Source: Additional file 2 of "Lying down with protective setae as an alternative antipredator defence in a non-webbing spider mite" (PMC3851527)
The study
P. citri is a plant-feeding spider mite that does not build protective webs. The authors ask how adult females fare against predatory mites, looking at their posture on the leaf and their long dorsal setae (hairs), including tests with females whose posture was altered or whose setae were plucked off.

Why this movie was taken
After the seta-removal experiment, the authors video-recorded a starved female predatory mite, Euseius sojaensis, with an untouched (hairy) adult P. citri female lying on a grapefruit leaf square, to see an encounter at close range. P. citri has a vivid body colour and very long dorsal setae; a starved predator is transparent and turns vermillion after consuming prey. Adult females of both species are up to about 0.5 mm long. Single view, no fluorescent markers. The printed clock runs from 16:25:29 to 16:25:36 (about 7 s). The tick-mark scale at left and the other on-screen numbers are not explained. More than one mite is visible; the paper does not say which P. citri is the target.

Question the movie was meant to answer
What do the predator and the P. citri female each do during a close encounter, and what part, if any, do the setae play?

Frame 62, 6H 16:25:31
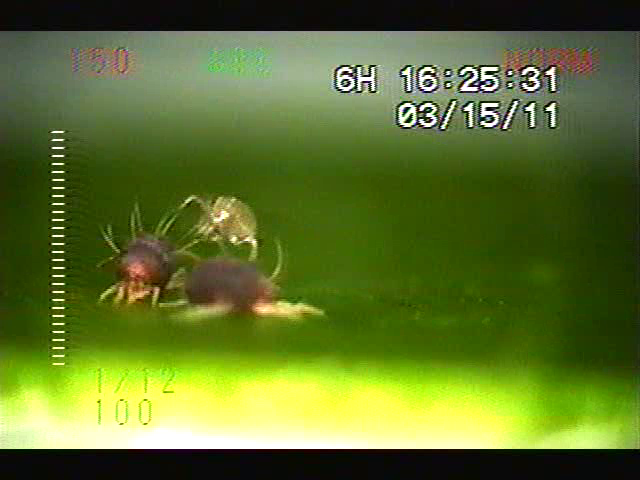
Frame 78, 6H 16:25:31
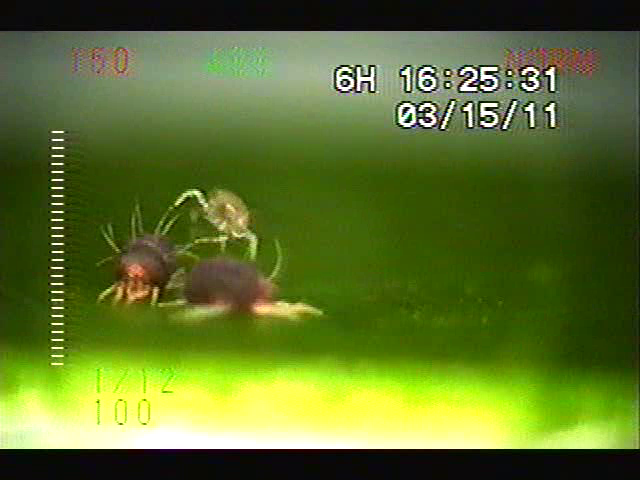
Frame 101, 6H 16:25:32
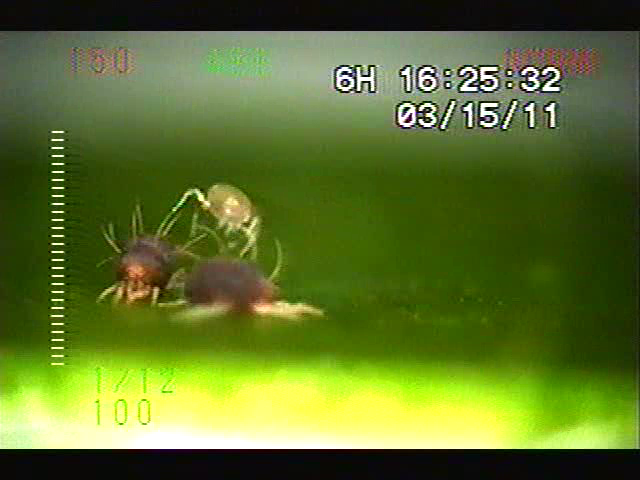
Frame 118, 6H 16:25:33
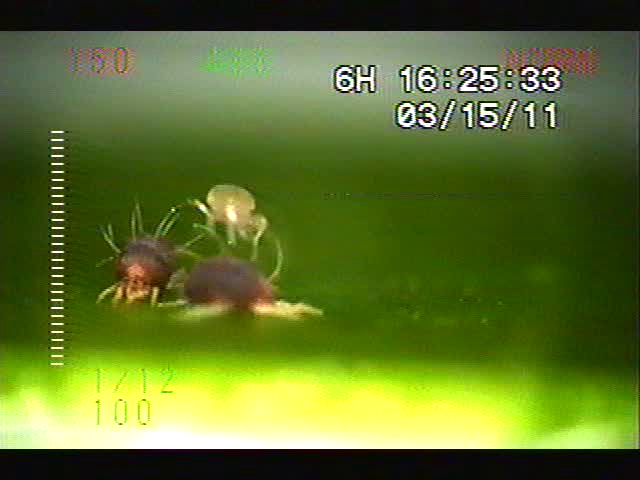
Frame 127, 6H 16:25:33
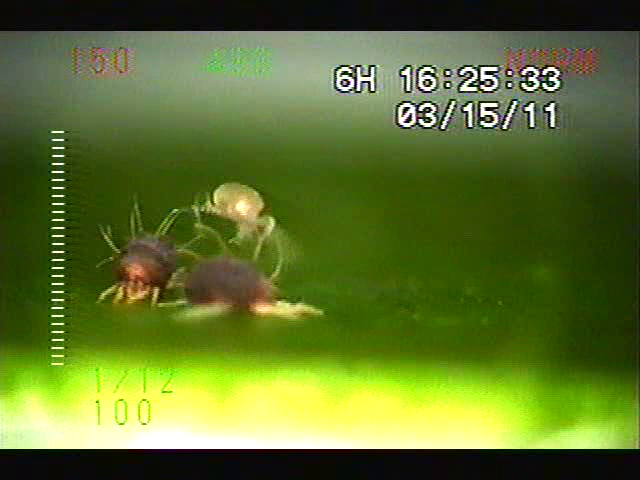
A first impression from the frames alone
Predator seems to use the setae as scaffolding, suspended over the prey. Seen: one arched limb stays aligned with a neighbour's seta tip from about frame 62 into the turn, while the body rises until leaf shows beneath it. When the predator vanishes, three arched setae stand where some of its supports appeared to be. Inference: it bridges two prey on their setae without standing on either cuticle. Setae might then protect by offering footholds that keep the mouthparts about a seta's length up, rather than by pricking or repelling. The same footholds could also help a predator climb over prey.

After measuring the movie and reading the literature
Predatory mite perches on its prey's hairs
In one filmed encounter, a hungry predatory mite rose above two motionless spider mites with at least two legs touching their long back hairs, bending one hair toward itself until it slipped free, but whether the hairs carried its whole weight or kept its mouth away was not tested.

What cannot be tested comes first. There is one side-view encounter, one predator and two females; no second angle, no plucked female on film, and no visible bite. So the movie can show where some feet are, not why the prey survived.

Long back hairs protect adult citrus red mites: about 13% of hairy and 93% of plucked females were eaten, although about a third of normal lying females were eaten in another test, so the defence is incomplete. The authors explain this clip as a predator repelled by an elastic hair. The first reader saw a predator perched on the hairs.

The core of that holds. One leg ends at the tip of a neighbour's seta from about frame 62. Alignment alone could be overlap, but the seta bends: its lean toward the predator reaches about 5 px at frame 128, more at the tip than near the base, while its partner moves about 1 px or less. In the next three distinct images it disappears onto its partner, and then stands apart again one step later; free images show both setae in 29 of 29. My earlier figure of 12 px measured the gap between the two setae and is withdrawn. On the nearer female, a limb joins an arched seta half-way up its shaft. The predator's body has meanwhile risen.

Several measurements speak against full suspension. One foot ends at the neighbour's flank or seta base from 136 to 149. Hind feet are hidden. The nearer female's seta shows no clear bending, and the lean of the neighbour's seta comes and goes before frame 101. Probing legs with weight on unseen feet remain possible.

Nor does the clip set footholds against repulsion. With about ten distinct images per second, the predator's exit is a blend followed by an empty field, with an even clock. An elastic push may have caused it, but the bend I can measure points toward the predator and is released about 0.3 s earlier; the visible arched seta recoils by no more than about 1 px. A jump or slip fits as well.

In the other movie the predator keeps its hind legs on the leaf and probes setae with its forelegs: footholds are seen in one of two movies. The paper already says setae keep the mouth from the body. What is left is a small addition: feet on setae of two females, and one seta bent toward the predator. Hairs that deny attachment in snails and entangle predators in beetle larvae are the nearest other cases I opened. Two synchronised views of intact and trimmed females, single and paired, would decide it.

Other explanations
A. Overlap in one view, predator standing on leaf behind: the neighbour's seta contact is excluded by its bending and recoil (0.07 for that contact); about 0.25 for the mid-shaft contact, where no bending was measured; about 0.4 for some hidden feet.
B. The paper's account, predator pushed off by a bent seta at 16:25:34: FOR, a real exit within about 0.1 s at that time, up and left. AGAINST as seen here, the measured bend is toward the predator, its release comes about 0.3 s before the exit without ejecting it, and the visible arched seta recoils no more than about 1 px. Its tip, and other setae, were covered by the predator, so they could still be the spring. About 0.45.
C. Predator jumps, slips or drops by itself: fits the same frames. About 0.45.
D. Edit at 150-151: even clock and a blended motion image speak against it. About 0.07.
E. Air or camera sway moving the seta: its partner and the left pair hardly move. About 0.02.
F. Legs are only probing or brushing setae, as in Additional file 1, with weight on unseen feet: fits the small, intermittent leans. About 0.2.

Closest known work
PMC3851527 (opened, nearest): same movie; setae keep the predator's mouth from the body and attacks come from above. What is left as new: the predator's feet on setae of two females and the seta bent toward it, seen once. PMC10899286 (opened at passages): snail shell hairs stop firefly larvae attaching; same is hairs affecting a predator's purchase, but there they deny it. PMC6983295 (opened at passages): detachable dermestid hastisetae obstruct and entangle predators; nothing detaches or traps here. PMC8151106 (not opened, abstract only). Ten searches of PMC titles and abstracts found no report of a predator standing on its prey's setae; subscription acarology journals were not covered.

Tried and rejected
My own '+12 px graded bending': withdrawn, it is the spacing between two setae (a check against). Splice at 150-151: unlikely. Sway as the cause: rejected. Recoil of the visible arched seta as launching spring: not seen, tip covered. Repeat in Additional file 1: not found. Sizes in micrometres: not attempted, tick scale unexplained. Centroid after frame 120 is approximate, since waving limbs enter the segment.

